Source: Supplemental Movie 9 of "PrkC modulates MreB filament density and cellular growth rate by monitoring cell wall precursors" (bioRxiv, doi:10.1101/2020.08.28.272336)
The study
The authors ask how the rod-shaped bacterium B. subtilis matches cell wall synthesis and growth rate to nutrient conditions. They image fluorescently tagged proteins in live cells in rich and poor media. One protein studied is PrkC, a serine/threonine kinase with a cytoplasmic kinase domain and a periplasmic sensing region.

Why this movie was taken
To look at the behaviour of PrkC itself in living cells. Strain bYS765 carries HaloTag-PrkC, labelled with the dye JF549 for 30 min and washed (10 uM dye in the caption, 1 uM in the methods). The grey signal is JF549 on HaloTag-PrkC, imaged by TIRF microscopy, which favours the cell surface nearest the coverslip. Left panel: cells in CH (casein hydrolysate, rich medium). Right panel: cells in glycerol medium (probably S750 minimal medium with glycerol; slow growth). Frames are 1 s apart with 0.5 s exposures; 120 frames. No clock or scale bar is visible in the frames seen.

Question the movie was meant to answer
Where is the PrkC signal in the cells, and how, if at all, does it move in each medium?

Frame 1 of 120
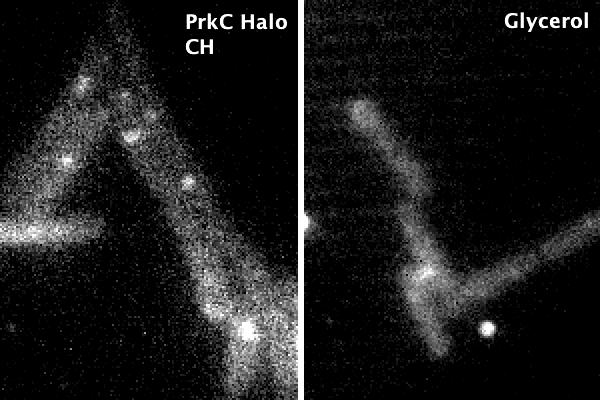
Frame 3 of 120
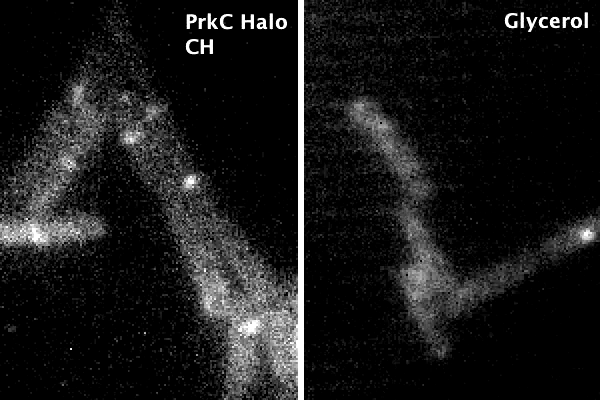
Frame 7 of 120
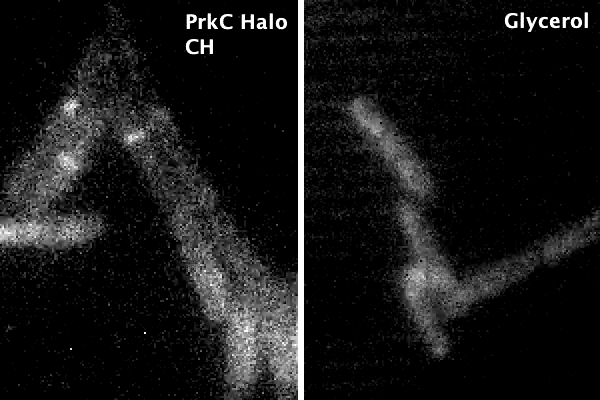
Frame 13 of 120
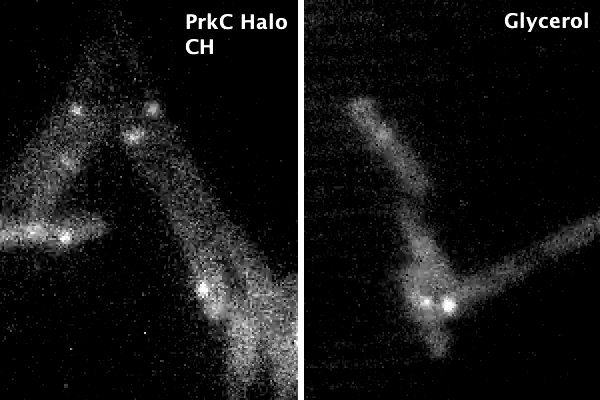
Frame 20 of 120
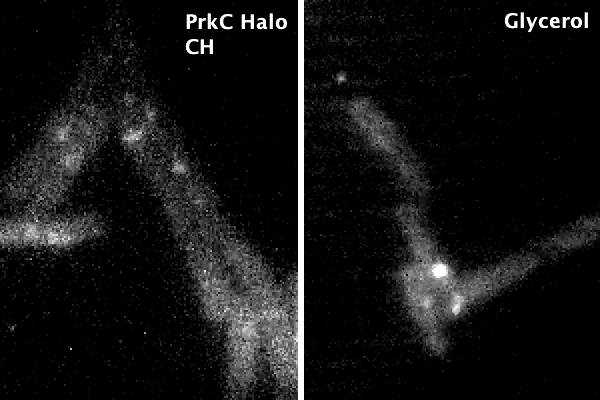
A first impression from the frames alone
One PrkC site stays occupied and fixed for the whole movie while the surrounding membrane pool fades by about half. Seen: a focus stays at nearly the same place in every sheet frame from 1 to 120 and remains distinct as the haze dims. In several frames (such as 7, 35, 96, 109) it looks drawn out crosswise or broadened, not like one compact spot. Inference: it may be a PrkC cluster or a site that is refilled, held by wall material or a static envelope partner; it lies close to the neighbouring body, so cell contact could matter. One JF549 molecule would be unlikely to remain visible this long. A stuck dye aggregate under the cell is the main rival.

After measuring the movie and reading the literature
Fixed PrkC spot may mark a division site
One spot of the kinase PrkC stays put for the whole two-minute movie and is drawn out across its cell, which fits PrkC gathered at a division wall, a known place for it, although no division marker was imaged.

The tests that would settle this finding, a septum marker, an unlabelled-protein control, bleaching of the spot and displacement of the cell over the glass, are not available in these files. What follows concerns one spot in one movie.

PrkC is a membrane kinase that the authors describe from this movie as showing only diffusion. The reader's focus plainly does not diffuse. It is detected in 120 of 120 frames, exceeds displaced positions in its own cell in all of them, and moves about one pixel or less relative to an off-cell speck. One part needs correcting: the display clips the black level, so raw values exaggerate haze loss. An offset-free regression gives about 30-40% over most of the field, against 12% (CI 4-19%) for the focus. It does fade less, but not against a haze that halves.

The reader's remark that it looks drawn out crosswise also holds. With the cell's own background lane subtracted in three ways, it is 1.4-1.55 times wider across the cell than along it, within 8 degrees of perpendicular, in every third of the movie; 12 round spots injected in the same lane give 0.86-1.12. It covers most of the lane's width. A bar across a rod is most simply a division site, and GFP-PrkC is already published at septa and poles of growing B. subtilis, targeted by its transmembrane segment and not by PASTA binding. I put this at about 60%.

Several measurements go against a firmer claim. Two more CH sites are fixed in 98% of frames, yet only 1 of 3 is robustly bar-shaped: site C is round, and site B's orientation reverses with the background model, while its controls are too scattered to judge. The focus showed no motion relative to glass, and growth could not be measured, so a stuck aggregate (about 18%) or a side-wall patch (about 17%) survives. Two membranes seen edge-on could brighten any membrane protein at a septum. A RodZ movie with the same dye has no CH site this persistent but one in glycerol, so it is only a partial control.

Why the spot persists is untested. Slower fading and slightly raised noise would suit exchange with the mobile pool, but neither shows it. One dye molecule is unlikely because of the width, not the duration: an off-cell speck blinks all-or-none and is on for 97 frames. The source paper mentions no septal PrkC in the passages read, and Figs 3, S3, 4 and S4 contain no PrkC image. What remains as new is small: two-minute stability of a known location, seen once.

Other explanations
1) Double membrane at a septum without recruitment: about 20% (inside the 60%). For: any membrane protein could look brighter. Against: A is about 3x offset-corrected haze (inference); the one MraY cell in SM8 shows no bar, though it may have no septum.
2) Stuck dye aggregate or debris: about 18%. For: no motion relative to glass, slow fading, and a fixed round site C. Against: wider than off-cell specks (sd 3-4) and aligned across the cell, but alignment rests on one object.
3) Fixed side-wall PrkC patch or two neighbouring clusters: about 17%. Shape cannot exclude two emitters across the cell.
4) Cell contact: about 5%. A lies within its own lane, but the neighbouring body begins beside it.
5) One immobile JF549: poor for A because of its width. The duration argument alone is weak: an off-cell speck is on in 97 of 120 frames with all-or-none gaps.

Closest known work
Nearest, PMC5786024 (opened): GFP-PrkC is at septa and poles in exponential B. subtilis, needing the TM segment and not PASTA domains, GpsB, EzrA or DivIVA. Same protein, species and growth phase; differs in xylose-induced GFP, LB, and no time course in the passages read. What is left as new is only that one such spot stays fixed for two minutes beside a mobile pool and fades less than it. Its ref. 20, probably Pompeo 2015, was not opened. PMC4478028 (opened at keywords): PrkC and WalR, no PrkC imaging found. PMC3145798 (abstract): PknB localization needs its extracellular domain, unlike PrkC. PMC7029143 (abstract): RNase Y tracking by TIRF. No live turnover study of PrkC was found in these searches.

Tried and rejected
B as a second transverse bar: withdrawn; orientation depends on the background model and its injected controls scatter 0.56-1.58. C as a bar: round. Glycerol site as a bar: unmeasurable. Glass-versus-cell test by growth: cell tip flat at 98-101 px, other registrations implausible. Right-body edge measurement: failed (caught the panel border). Bleaching steps: none resolvable. Noise as exchange: marginal. Raw haze loss: biased by clipping. Persistence hits in SM2, SM3, SM8: mostly labels, scale bars or filaments. First script failed on import.

